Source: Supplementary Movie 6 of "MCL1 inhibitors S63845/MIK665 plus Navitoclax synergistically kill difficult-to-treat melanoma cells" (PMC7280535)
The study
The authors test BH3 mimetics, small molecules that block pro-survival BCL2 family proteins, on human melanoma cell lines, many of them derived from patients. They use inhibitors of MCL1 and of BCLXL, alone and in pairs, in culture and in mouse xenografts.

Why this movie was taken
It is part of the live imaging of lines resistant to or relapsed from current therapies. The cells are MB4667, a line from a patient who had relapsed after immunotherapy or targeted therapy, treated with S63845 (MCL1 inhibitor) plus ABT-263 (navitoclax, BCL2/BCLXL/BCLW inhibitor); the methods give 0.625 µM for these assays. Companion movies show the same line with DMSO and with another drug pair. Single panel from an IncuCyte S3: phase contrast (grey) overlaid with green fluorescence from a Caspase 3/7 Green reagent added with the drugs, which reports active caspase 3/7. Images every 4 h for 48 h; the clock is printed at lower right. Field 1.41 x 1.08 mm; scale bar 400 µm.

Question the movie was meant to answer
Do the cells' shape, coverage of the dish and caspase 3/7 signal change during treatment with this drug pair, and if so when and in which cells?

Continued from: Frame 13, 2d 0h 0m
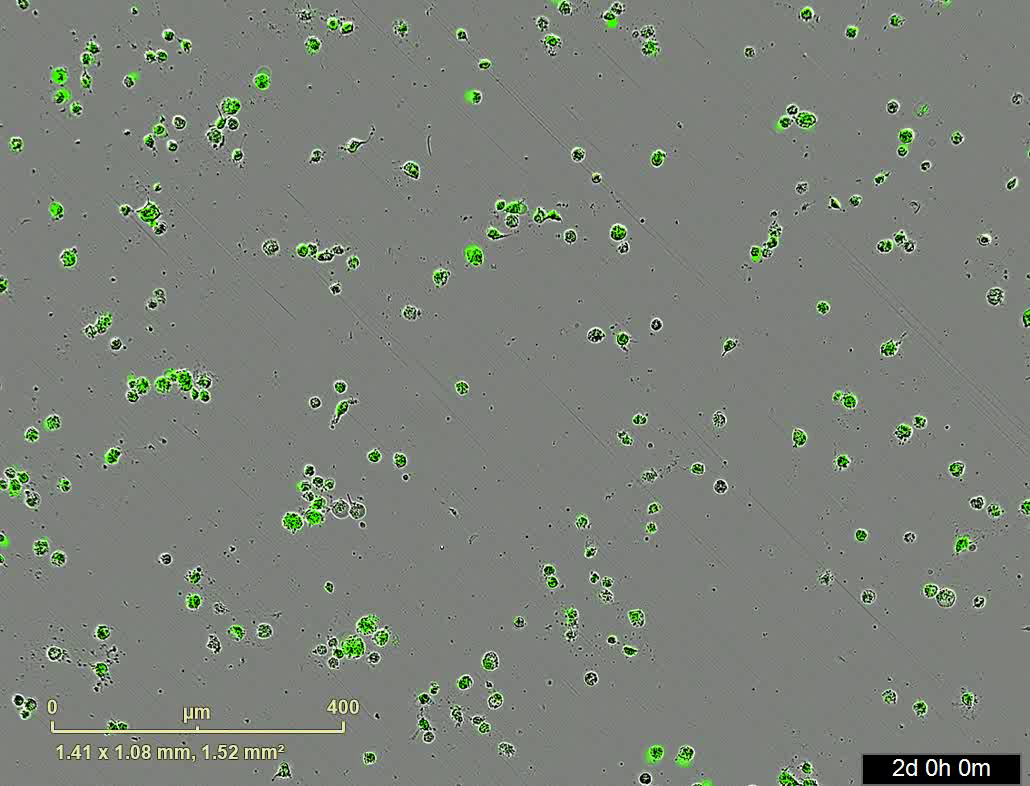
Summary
These melanoma cells kept BAX and BAK restrained with MCL1 and BCLXL-type guards, as known from other work. Blocking both arms probably released mitochondrial apoptosis. At 0 h most cells were spread, with little reporter signal. By 4 h nearly all had shrunk and rounded into reporter-positive, often fragmenting bodies, so they were probably already primed to die. Most remaining spread cells followed by 8 h. One adjoining pair kept reshaping to 12 h with diffuse signal like that of untreated cells; its members then rounded in turn, and both had collapsed by 20 h.

No neighbours visibly cleared the corpses. From 12 h, reporter-positive haze came and went around individual bodies, one large body ballooned to about 36 µm at 16 h and shrank again, and rounded bulges, a lifted membrane rim and pale swollen ghosts appeared later. This suggests asynchronous secondary necrosis, although defocus may explain some haze. Most corpses held position, but some drifted and joined others by 48 h, passively; many of these moves fell in the two intervals when the whole plate appears to have been shifted. No cell visibly respread or divided.

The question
Yes: shape, coverage and reporter signal all change, mostly between 0 and 4 h, in nearly all spread cells. The 8 h frame shows the late responders rounding, and the 12 to 20 h frames show the last clear spread pair dying. Coverage falls because cells shrink, and it does not recover by 48 h. In the companion DMSO movie the same line stays spread and fills the dish over 48 h, so the collapse is a treatment effect. Shape is the clearer readout early: at 4 h untreated spread cells also show diffuse reporter signal, as much in total as the treated field. That signal fades almost completely by about a day without death, while the compact signal in treated corpses persists, so the excess caspase 3/7 signal becomes distinct from about 12 h. The movie cannot order caspase activation and rounding within the first 4 h, and signal at later times reports corpses as much as new activation. The other drug pair collapses this line equally fast, but no single-drug movie is available here, so the two drugs' contributions cannot be separated. Regrowth after washout is not tested.

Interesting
First, the last two spread cells were neighbours and both died late. They could be sisters sharing BIM, BAX/BAK or guard levels, or contact could have protected them. The delay is clear; its cause is a guess from one pair. Lineage tracking before treatment, imaging every few minutes and single-cell protein staining would test this.

Second, corpses lost membrane integrity at different times and in different forms: transient reporter-filled lobes, a lifted rim, and slow swelling into pale ghosts with little reporter. Staggered membrane failure is likely, and in a tumour it might release inflammatory signals. In other cells gasdermin E and swelling-activated NINJ1 contribute (PMC8720079, PMC10657445). A membrane-impermeant dye, LDH and HMGB1 release, and knockout of either gene would test the mechanism.

Third, a few corpses stayed elongated or kept processes for many hours while most rounded. Perhaps contraction stopped before adhesions released, through ATP loss or weak ROCK1 activation. The shape difference is clear, the explanation speculative. Imaging ATP, myosin and focal adhesions, with and without ROCK inhibition, would help.

